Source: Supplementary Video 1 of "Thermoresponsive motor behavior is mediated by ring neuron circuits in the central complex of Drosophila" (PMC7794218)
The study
The authors use calcium imaging, electrophysiology, circuit tracing and thermogenetic manipulation to ask whether ellipsoid body ring neurons of the adult Drosophila brain take part in processing external temperature and in temperature-related movement.

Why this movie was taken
It accompanies the closer look at R2/R4 ring neurons. A whole brain was dissected from an adult fly (2 to 5 days old) carrying EB1-Gal4 driving the calcium sensor GCaMP6f in these neurons (green, brighter when calcium rises), and kept in saline in a Peltier-controlled chamber. The bath was gradually heated from about 20 to 35 °C; the general protocol then cools back to 20 °C, but whether the movie includes cooling is not stated. Widefield imaging, 20x water immersion lens, 4 images per second; playback speed is not stated. Single view; no clock, temperature readout or scale bar is visible in the first and last frames. The related figure measures individual cell bodies.

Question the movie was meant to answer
Does GCaMP fluorescence in individual labelled neurons change during the temperature ramp, and if so, when and in which cells?

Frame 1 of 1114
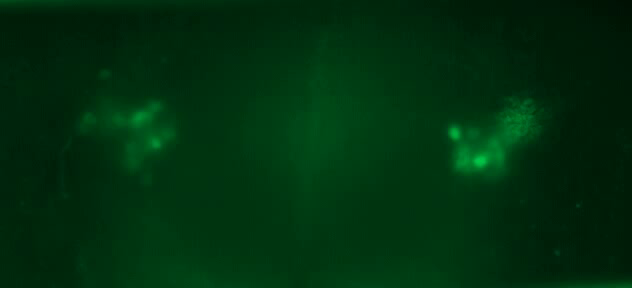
The labelled cells are ring neurons, a paired population with somata in each brain hemisphere. Each cell normally sends a neurite inward, receives input (much of it visual) on dendrites in the bulb, and extends an axon into the ellipsoid body, the ring-shaped midline neuropil of the central complex. From other work, most ring neurons are GABAergic, so their firing would shape heading and locomotor circuits largely by inhibition. Depolarisation opens voltage-gated calcium channels, and GCaMP6f reports the calcium that enters. The warming ramp asks whether temperature changes that calcium, and in which cells. Because the brain is isolated, any response must come from the neurons themselves or from circuits left in the explant, not from intact antennae.

At the start, presumably near 20 °C, both clusters carry a modest signal, with a few somata standing out from dimmer, blurred neighbours. This could reflect unequal resting calcium, but also unequal sensor expression or focal depth, so one frame cannot identify active cells. The midline shows only haze, with no resolved ellipsoid body ring. A textured patch lateral to one cluster lacks a clear counterpart and may not be neuronal. These levels are the baseline for each cell.

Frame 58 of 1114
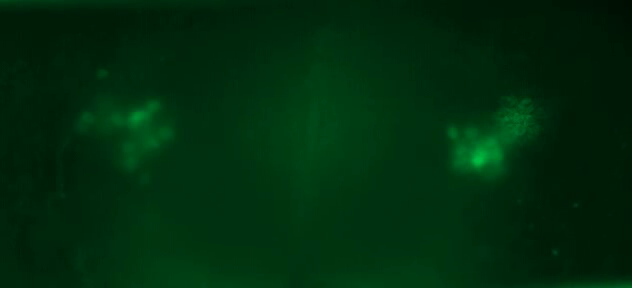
Individual ring neurons are already changing their calcium in opposite directions, so the labelled population is not behaving as one unit. In one hemisphere, the isolated soma at the cluster's medial edge starts bright and loses most of its excess signal early, while the dim soma beside it hardly changes. A bright soma in the opposite cluster fades over the same early period. Later, GCaMP rises deep in the first cluster, filling a previously dim gap beside its brightest soma; this may be a cell below focus.

Uniform bleaching or a lamp change would not dim some cells and brighten another, though slight tissue drift could contribute. The fading cells probably were firing and then slowed, letting pumps and exchangers clear their calcium; the rising cell has probably depolarised. With no temperature readout, early warming, spontaneous activity and a response to the excitation light switching on all remain possible. The textured patch stays nearly steady, unlike these somata.

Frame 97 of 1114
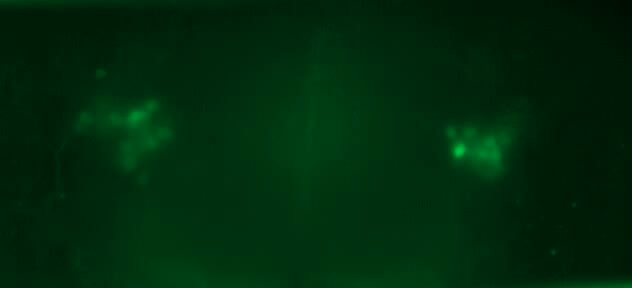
Activity passes from one ring neuron to another within the same cluster. The central soma, previously brightest, begins losing its excess GCaMP signal first; about a second later, if movie frames match the 4-per-second recording, a dim soma near the medial edge starts to climb, reaches a plateau within about 5 seconds and stays bright. Most of the two changes therefore overlap. The opposite cluster is nearly steady and other nearby cells change much less, so neither uniform heating of the sensor nor bleaching explains the switch. The medial cell has probably depolarised and kept firing: from other work GCaMP6f releases calcium with a half-time near 0.3 s at 20 °C (PMC5138832), so a sustained plateau suggests continuing calcium entry. Ring neurons of one type can inhibit each other (PMC9477501), but the central cell fades before the medial cell is bright, so release from inhibition or independent spontaneous activity fits better than the medial cell silencing it. Warming remains untested without a temperature trace.

The textured patch collapses as the medial cell reaches its plateau. Nearby somata keep their sharpness, so a general focus shift is unlikely. It fades over a few seconds, much like a soma after a bout, so an out-of-focus labelled neuron or its fine processes fits at least as well as glia; detached material moving away is still possible.

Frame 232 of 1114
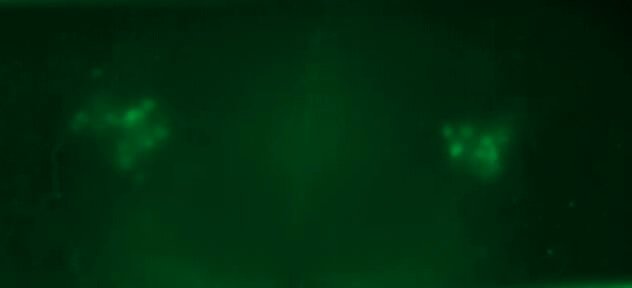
The medial ring neuron ends its active episode and then starts to reactivate, so its calcium comes in bouts and the earlier plateau was temporary. Its GCaMP signal falls steeply at first, then more slowly until the soma is no brighter than its neighbours, and partly recovers only at the end. Adjacent somata stay nearly level and similarly sharp throughout, which argues against a focus shift or lamp change.

If movie frames match the 4-per-second recording, the decline lasts roughly 20 seconds, far slower than GCaMP6f itself decays. Firing therefore probably tapered off, with pumps and exchangers keeping pace, and has now resumed. No neighbour brightens as this cell falls quiet, giving no sign that it was holding them down through inhibition.

The opposite cluster shows at most slight dimming, which bleaching or heating of the sensor could explain. A steady warming ramp alone would not obviously make one cell fall and rise, so spontaneous slow bursting remains a good explanation.

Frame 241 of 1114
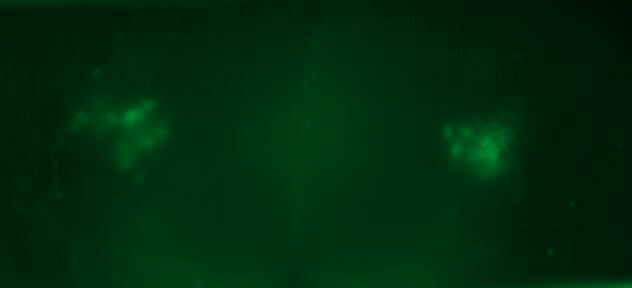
The medial ring neuron's reactivation proves brief: its soma holds its GCaMP signal at first, then fades steadily to near its neighbours' level. At 4 images per second this takes under two seconds, close to the sensor's own decay plus somatic calcium clearance, so a short burst probably just stopped, unlike the earlier slow tapering. The two somata beside it and the opposite cluster stay nearly steady, arguing against lamp change or bulk movement.

Meanwhile, calcium signal builds across the lateral half of the same cluster, beginning before the medial soma dims: a faint flash comes first, drops back, then a larger rise follows within about a second. It spreads over and between somata to the outer edge as a fine-grained haze. That quick, two-step onset suits one or more depolarising neurons below focus; the mesh-like texture would also suit glia wrapping the cell bodies. The haze lies over the cluster itself, while the site of the earlier lateral patch stays almost dark, so this is probably a different source. The order would allow lateral cells to inhibit the medial one, but a single coincidence cannot show it, nor tie either change to warming.

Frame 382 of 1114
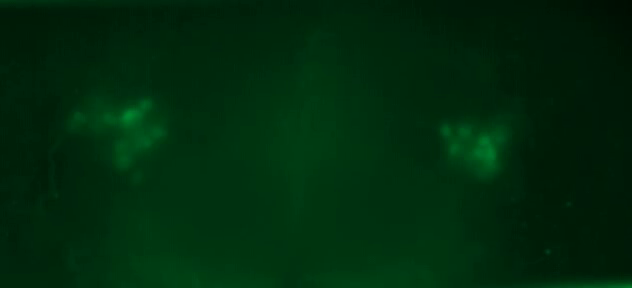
The lateral haze subsides while a ring neuron at the far lateral edge of the same cluster has its own calcium episodes, so these are probably separate signals. The haze holds for several seconds and then fades over roughly 20 seconds, if movie frames match the 4-per-second recording, and rounded somata become clearer where it lay over them; a remnant clears only near the end. The slow fade fits either glial calcium or an out-of-focus neuron whose firing tapers, and its quick start favours the neuron.

As the haze thins, the edge soma first has a brief bout of one to two seconds, falls back, then brightens again within about 3 seconds, holds, and loses its gain by the end. The neuron probably depolarised twice, firing for about 10 seconds the second time, before calcium cleared. The medial neuron shows no clear rebound as the haze fades, which weakens the idea that lateral activity was inhibiting it. The opposite cluster dims only slightly, so no shared warming response is visible yet; bouts in single cells still suit spontaneous bursting.

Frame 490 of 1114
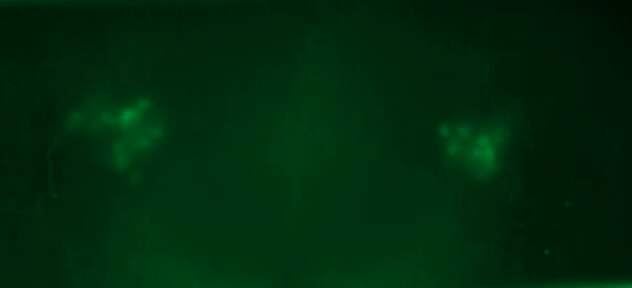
Both ring neuron clusters fall quiet. For about 27 seconds, if movie frames match the 4-per-second recording, no soma shows a distinct calcium episode. The lateral edge cell and the medial cell, which both had bouts earlier, stay low, and the lateral haze does not return. The brightest central soma keeps its rank among its neighbours, so it may simply hold more sensor or more resting calcium.

Somata in both hemispheres dim slightly and gradually together. Bleaching, the weaker fluorescence of warmer GCaMP or a shared small fall in calcium could each cause this, and these frames cannot separate them. The tissue also shifts slightly, perhaps through thermal expansion.

The lull shows that the earlier bouts were not a continuous rhythm. If the bath is warming here, it has not yet driven visible calcium entry. The cells may need a higher temperature, or warming may be suppressing spontaneous firing; without a temperature trace, neither can be favoured.

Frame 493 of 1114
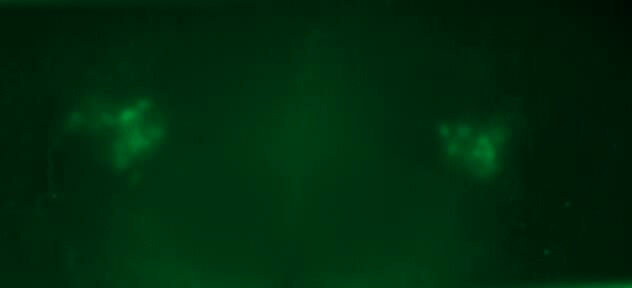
The lull ends abruptly, and in the cluster that had been silent: calcium surges in the medial half of the cluster without the textured patch, whereas nearly all the earlier episodes were in the patch-side cluster. The GCaMP signal hardly changes at first, then jumps between one image and the next, filling the dim gap among the somata beside that cluster's brightest cell, and stays raised. If movie frames match the 4-per-second recording, the jump takes no more than about half a second, fast enough for a burst of spikes opening voltage-gated calcium channels.

The signal is diffuse and blurs neighbouring outlines, so it probably comes from one or more ring neurons below focus. The brightest soma hardly shares the rise, and the patch-side cluster does not change at all, which argues against a lamp change or focus shift. Steady warming could have pushed these cells past a firing threshold, but the one-sided onset equally suits a spontaneous burst. That the previously quiet hemisphere fires first shows that earlier activity did not mark out the cells nearest threshold.

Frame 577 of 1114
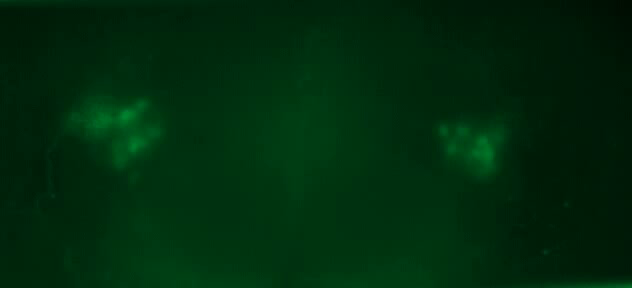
Activity in the patch-free cluster passes through three calcium sources in turn. The diffuse deep signal persists for about 9 seconds, if movie frames match the 4-per-second recording, so sustained calcium entry is likelier than a single brief burst. A sharply outlined soma beside it then ignites within half a second, holds for about 6 seconds, fades, and flickers on again at the very end. The deep haze thins while that soma is active and the dim gap below the brightest soma reopens, so one neuron probably fired while its deeper neighbours fell quiet.

As that soma begins to fade, a textured mesh appears over this cluster's lateral half within about a second, spreads toward the outer edge and holds. It resembles the patch and haze seen earlier, but those were in the other hemisphere, so each side has a textured source of its own. Its step-like onset and plateau match the bouts of nearby somata, which favours out-of-focus or overlapping neurons over a slow glial event. It again accompanies the end of a soma's episode, but two coincidences cannot establish inhibition.

The patch-side cluster and the brightest soma stay nearly level, so no population-wide warming response is visible.

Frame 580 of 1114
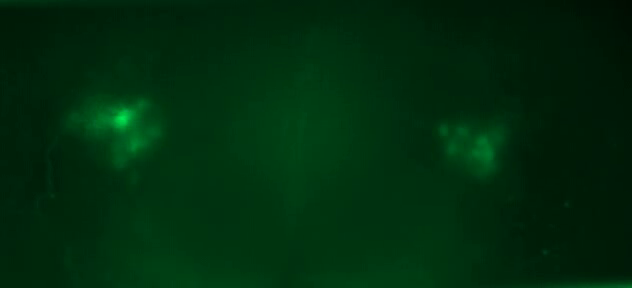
A ring neuron in the middle of the patch-free cluster has probably just started an intense burst of firing. GCaMP rises modestly at first around this soma, then jumps to the strongest signal in either cluster. If movie frames match the 4-per-second recording, the whole rise takes about 0.75 s, which suits closely spaced spikes driving voltage-gated calcium entry faster than pumps can clear it. The peak moves slightly laterally as it grows, so the source may be a neuron overlapping or lying beneath the soma already visible there.

It does not ignite alone. The outlined soma that had just faded re-lights briefly as this burst begins, and signal in the gap beside it rises too, so neighbours in this cluster may share an input or excite one another indirectly. The lateral mesh is unchanged at the peak, so lateral activity does not silence every nearby neuron, which further weakens the inhibition idea.

The patch-side cluster does not join in, ruling out a lamp change. Warming may have pushed these cells past threshold, but a spontaneous burst fits equally well.

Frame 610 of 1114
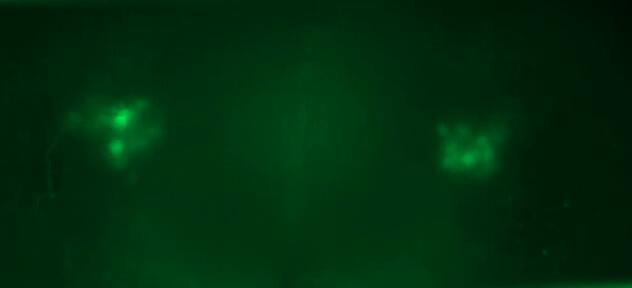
Ring neurons in both hemispheres now become active together, the first clear sign of bilateral recruitment. The neuron that had just ignited keeps a high GCaMP signal for the full 7.5 seconds, if movie frames match the 4-per-second recording, so it probably keeps firing. Nearby, the previously bright soma on its medial side fades over the first few seconds. A different soma in that cluster then brightens and holds, while one in the opposite cluster starts rising within about the same second. Roughly two seconds later, the area medial to that second cell fills with diffuse signal, probably from overlapping neurons below focus.

Other somata in the opposite cluster stay nearly level and sharp, so lamp or focus change explains this poorly. Near-simultaneous onset after a long quiet period fits a shared drive, such as warming reaching threshold or common synaptic input. Only some cells respond, though, and without a temperature trace coincident spontaneous bursts remain possible. The lateral mesh weakens without silencing the sustained cell.

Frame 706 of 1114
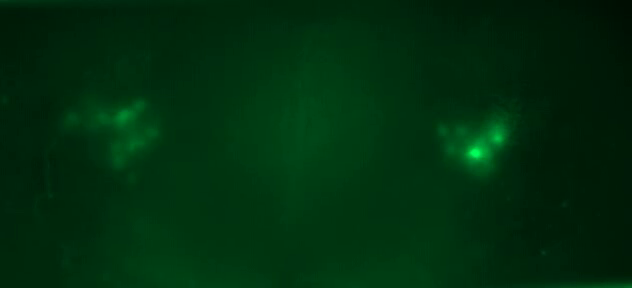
Ring neuron activity shifts from the patch-free cluster to the patch-side one. In the patch-free cluster, the strongly ignited neuron loses its excess GCaMP within about 10 seconds, if movie frames match the 4-per-second recording. A medial soma then brightens for about 10 seconds and fades, its earlier active companion falls quiet, the lateral mesh has a second episode, and the strong neuron refires for only 2 to 3 seconds. The bilateral activation was therefore not a lasting shared state.

In the patch-side cluster, the diffuse medial signal clears, unmasking a soma that fires several bursts of about a second each. Central calcium then builds, and one central neuron ignites within half a second, followed about 1.5 seconds later by a more lateral one; both hold, so they are probably firing steadily. Shared input could link them. Their dim neighbours argue against lamp change.

The textured patch returns at the same site as at the start of the movie. It switches on within about a second, holds, fades before the pair ignites, and flashes again for about 2 seconds afterwards. Returning to one place rules out detached debris, and soma-like timing favours an out-of-focus neuron over slow glial calcium. Bouts now come more often than in the lull and involve both hemispheres, consistent with warming raising excitability, but the staggered timing still allows spontaneous bursting.

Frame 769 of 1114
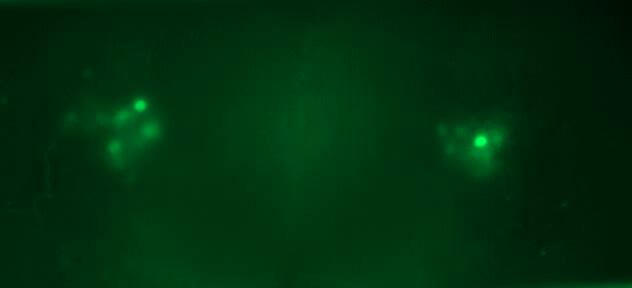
Ring neurons in both hemispheres are active together again, with new cells taking over from the pair that had been firing. In the patch-side cluster, the bright central neuron holds for about 5 seconds, if movie frames match the 4-per-second recording, then loses its GCaMP excess over the next 5. Its lateral partner fades more slowly, which weakens the idea that shared input drove both. A different soma between them then ignites within half a second and stays the brightest, probably through sustained firing. The textured patch flashes for about 2 seconds before that ignition.

In the patch-free cluster, a medial soma ignites as that central neuron is fading and holds for at least 8 seconds. A lower soma fires three bouts, the first of 4 to 5 seconds and the next two under 2 seconds, and the neuron that dominated earlier fires two brief ones. A cell at the medial edge brightens by the end. Activity on both sides overlaps, so the hemispheres are not simply alternating.

More cells are now active at once than in the lull, consistent with warming raising excitability. Sustained and brief bouts run side by side with separate onsets, which suggests cell-specific thresholds or intrinsic bursting; without a temperature trace, warming remains unproven.

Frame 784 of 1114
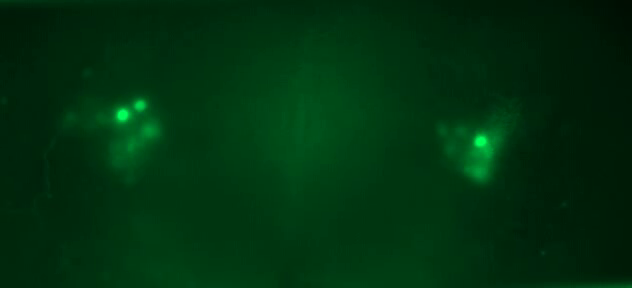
Ring neurons in both hemispheres keep recruiting new cells while others are still active, so bouts now overlap. In the patch-free cluster, one soma loses most of its GCaMP signal within about 1.5 seconds, if movie frames match the 4-per-second recording, so a short burst has probably ended. As it reaches its neighbours' level, a modest soma beside the already bright medial one ignites within about a second and holds, becoming that cluster's brightest. The medial cell hardly dims, giving no sign of strong mutual inhibition, although ring neurons of one type inhibit each other in other work (PMC9477501). A smaller soma deeper in the cluster rises weakly.

In the patch-side cluster, the bright central neuron stays active while calcium below it rises in two quick steps: first in the region just beneath it, then, about 2.5 seconds later, in a group of somata at the cluster's lower edge. The textured patch flashes again within half a second of that second step, so it may share a trigger with those cells, though one coincidence is weak evidence.

Continued recruitment fits rising excitability with warmth, but the separate steps suggest cell-specific bursting rather than one common trigger.

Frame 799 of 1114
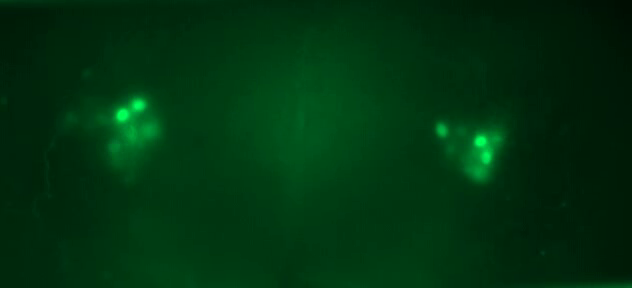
Ring neuron recruitment accelerates on both sides, and most cells already active stay active, so bouts now accumulate. In the patch-side cluster, a lateral soma steps up modestly, then a neuron just below the bright central one ignites within about half a second and holds, if movie frames match the 4-per-second recording. About two seconds later the isolated soma at the medial edge, bright at the start of the movie and silent since, jumps up and keeps rising. In the patch-free cluster, diffuse signal ignites below the bright pair, probably from deeper somata, within half a second of the neuron across the midline. At the end the medial member of the pair brightens and broadens laterally, perhaps through an overlapping cell, while the soma that had fired brief bouts lights up again.

The central neuron and the patch-free cluster's brightest soma hold throughout, so new firing does not visibly silence them; both are close to the brightest level the movie can show, so small dips could be hidden. Dim neighbours argue against lamp change. Rising excitability with warmth fits this accumulation, but staggered onsets suggest cell-specific thresholds, and the temperature is unknown.

The patch signal fades within about 2 seconds, as brief as its last flashes.

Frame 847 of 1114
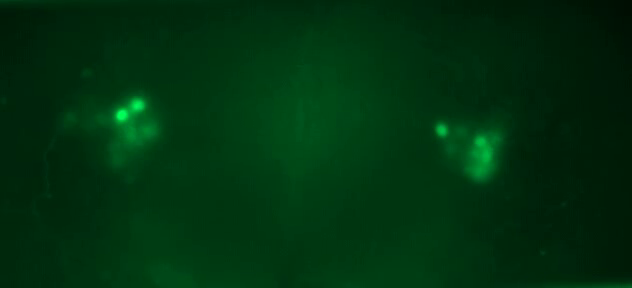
Recruitment peaks in the patch-side cluster, then its central group of ring neurons winds down together. A third soma, wedged against the bright central neuron and the one below it, ignites within about a second, if movie frames match the 4-per-second recording. All three stay bright for roughly 2 seconds, then lose GCaMP signal gradually over the last 6. That is slower than sensor decay, so firing probably tapers. The shared decline could reflect common input fading, mutual inhibition or adaptation.

The isolated medial-edge soma keeps climbing, holds, then dips and refires within about a second near the end. In the patch-free cluster the bright pair holds, which argues against a lamp change or bleaching, but the diffuse signal below it also fades, a medial-edge cell dips and refires, and the recently lit lower soma ends its brief bout early. The decline therefore involves cells on both sides while sparing others. The diffuse signal at the fading group's lower edge persists.

The accumulation of bouts was therefore not a steady climb, and simple excitation by warmth cannot explain all of it. The textured patch flashes briefly as the trio begins to fade; its flashes now recur about every 10 seconds, which looks more like one cell's rhythm than a response to the trio.

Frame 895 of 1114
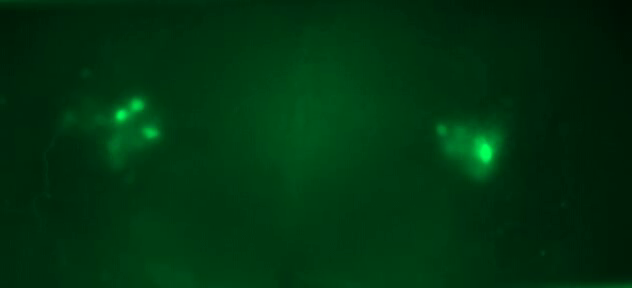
Ring neurons in both hemispheres fall quieter and then ignite together, so the wind-down was a pause. In the patch-side cluster, the central trio keeps fading for about 8 seconds, if movie frames match the 4-per-second recording. The medial-edge soma loses its excess GCaMP over the same period, while a lateral soma and the textured patch have modest, brief episodes.

Within the next 2 seconds that medial-edge soma reactivates, a neuron at the position of one of the trio becomes the brightest cell, and a medial soma lights up in the patch-free cluster. The near-simultaneous onset could mean common input, though with so many cells bursting it could also be chance. The durations differ: the medial-edge cell dims again within about 2 seconds while the other two hold, so each cell probably sets its own burst length. Diffuse signal then fills the gap beside the medial-edge cell, perhaps from deeper neurons.

In the patch-free cluster the pair behaves differently: its medial member fades only slowly, while its lateral member falls, refires, falls further and refires again, each cycle taking about 7 seconds. Those cycles, and the lower soma's bouts of under 2 seconds, argue against lamp change. Waxing and waning fits warmth-raised excitability with intrinsic bursting, but warming remains unproven.

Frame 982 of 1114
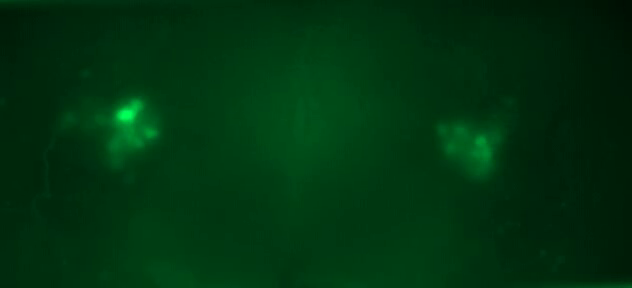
Ring neuron activity swings back to the patch-free cluster while the patch-side one winds down. In the patch-side cluster the trio fires again: two neurons join the bright one about 3 seconds in and ignite within a second of each other, if movie frames match the 4-per-second recording. A soma nearer the midline steps up with them. The trio then loses most of its GCaMP excess over the next 7 seconds, broken by a brief refiring of one member, and keeps fading; the midline-side soma fades more slowly. The medial-edge cell fires one strong burst of about 2 seconds, nearly as bright as its previous one. The same central cells have now fired and tapered together twice, which strengthens the case for shared input or coupling, though one of them can also fire alone.

In the patch-free cluster, the long-active pair also dims, so its activity was not permanent. Its lateral member then reignites within half a second and broadens, probably with an overlapping neuron, while the medial-edge soma fades with a short refiring. Signal between them rises late.

Opposite changes on the two sides argue against bleaching or heating of the sensor alone. If the bath is still warm, excitability is not uniformly raised; the temperature is unknown.

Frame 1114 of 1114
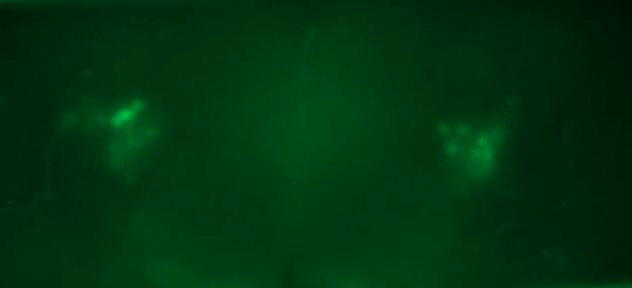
Ring neuron activity wanes on both sides as the movie ends, through further staggered bouts that are mostly brief. In the patch-free cluster, the bright lateral member of the pair loses its GCaMP excess gradually over more than 20 seconds, if movie frames match the 4-per-second recording, so its firing probably tapers. The somata below it fade earlier, broken by bursts of 1 to 3 seconds. As it declines, an adjoining soma on its lateral side lights up and stays active, keeping the pair's region the brightest.

The patch-side cluster's wind-down was only another pause: a lateral-central soma fires briefly, then signal spreads along the upper lateral edge and holds for more than 10 seconds while a member of the former trio fires a short burst alone. Two medial somata fire briefly as that group begins to fade, and most signal has subsided by the end. These separate rises argue against bleaching, as does the tissue background, which brightens slightly while the cells fade.

Across the movie, bouts are few and long early, typically 10 to 20 seconds, and frequent but short later, typically 2 to 3 seconds. That fits warming raising excitability and also ending each burst sooner; the late decline could reflect cooling, adaptation or chance. Without a temperature trace, the movie cannot decide.

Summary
Ring neurons have somata in each brain hemisphere and axons in the ellipsoid body. From other work, most are GABAergic (PMC9477501), and firing opens calcium channels that raise somatic GCaMP. Here the cells fire in separate bouts rather than as one population: signal usually steps up within half a second to a second, holds, then fades over seconds. Times assume movie frames match the 4-per-second recording.

A few cells are bright at the start. Over about the first 95 s, nearly all episodes are in the patch-side cluster (textured patch beside it at frame 1). Both clusters are quiet at about 95–122 s (frames 382–490). The other, patch-free cluster then fires first, with a strong ignition at 145 s (frame 580), and by about 152 s (frame 610) cells in both hemispheres are active. Recruitment accumulates to about 200 s (frame 799), when several somata on each side are bright beside dim neighbours. Bouts then wax and wane, with a central patch-side group firing and tapering twice. By 278 s (frame 1114) the patch-side cluster is mostly quiet, while the other keeps an active pair. Cooling, adaptation or chance could explain this decline.

The diffuse midline signal rises and falls with the somata, up by nearly half between the lull and the peak at 200 s, while tissue below the clusters, just as near to them, changes far less. It is probably calcium in ring neuron axons in the ellipsoid body, seen out of focus.

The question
Partly answered. GCaMP clearly changes in individual neurons: frame 382 shows two quiet clusters, frame 580 one strongly active cell, frame 799 several active cells in both hemispheres, and frame 1114 a partial return toward quiet. Responding cells are a changing subset of each cluster, with different onsets and durations. Bleaching, lamp change or heating of the sensor would not produce this pattern.

The movie does not show at what temperature any cell responds, or that warming is the cause. More frequent activity after frame 580 fits warming, but the cells bright at frame 1 show that activity does not require a late, warm bath. A temperature trace and an unheated control are needed.

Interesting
1. Bouts become shorter as they become more frequent. They typically last 10 to 20 s before about 150 s (frame 600) and 2 to 3 s in the last 100 s, although a few long ones persist. The isolated medial-edge soma of the patch-side cluster shows this: bright at frame 1, silent until about 199 s, then bouts of roughly 17, 3, 2 and 1.4 s. Warming could both trigger bursts and speed the currents that end them; adaptation or run-down could also shorten them. I am confident of the change, not the cause. Faster sensor kinetics in the warm cannot explain it, since the sensor's own decay is well under a second (PMC5138832). Repeated ramps and constant-temperature recordings, with and without tetrodotoxin, would test this.

2. A central group in the patch-side cluster fires and tapers together twice (frames 799–982), suggesting shared input or coupling. Its members later fire alone, so any link is not fixed, and widefield blur could exaggerate synchrony. Onsets in opposite hemispheres sometimes coincide, but not clearly more often than chance when so many cells are bursting. My confidence is low to moderate. Two-photon imaging, paired recordings, and synaptic or gap-junction block would test it.

3. Textured signal comes from more than one place. The frame 1 patch returns at the same site at about 153 s (frame 611) and then flashes for about 2 s roughly every 10 s; a separate mesh lies over the patch-free cluster at frame 580. Both switch on in about a second and fade over seconds, as the somata do, so out-of-focus labelled neurons or their fine processes are likelier than slow glial calcium, and debris is unlikely. My confidence is moderate. Focal stacks during a bout, or a glial marker with a second calcium sensor, would separate them.

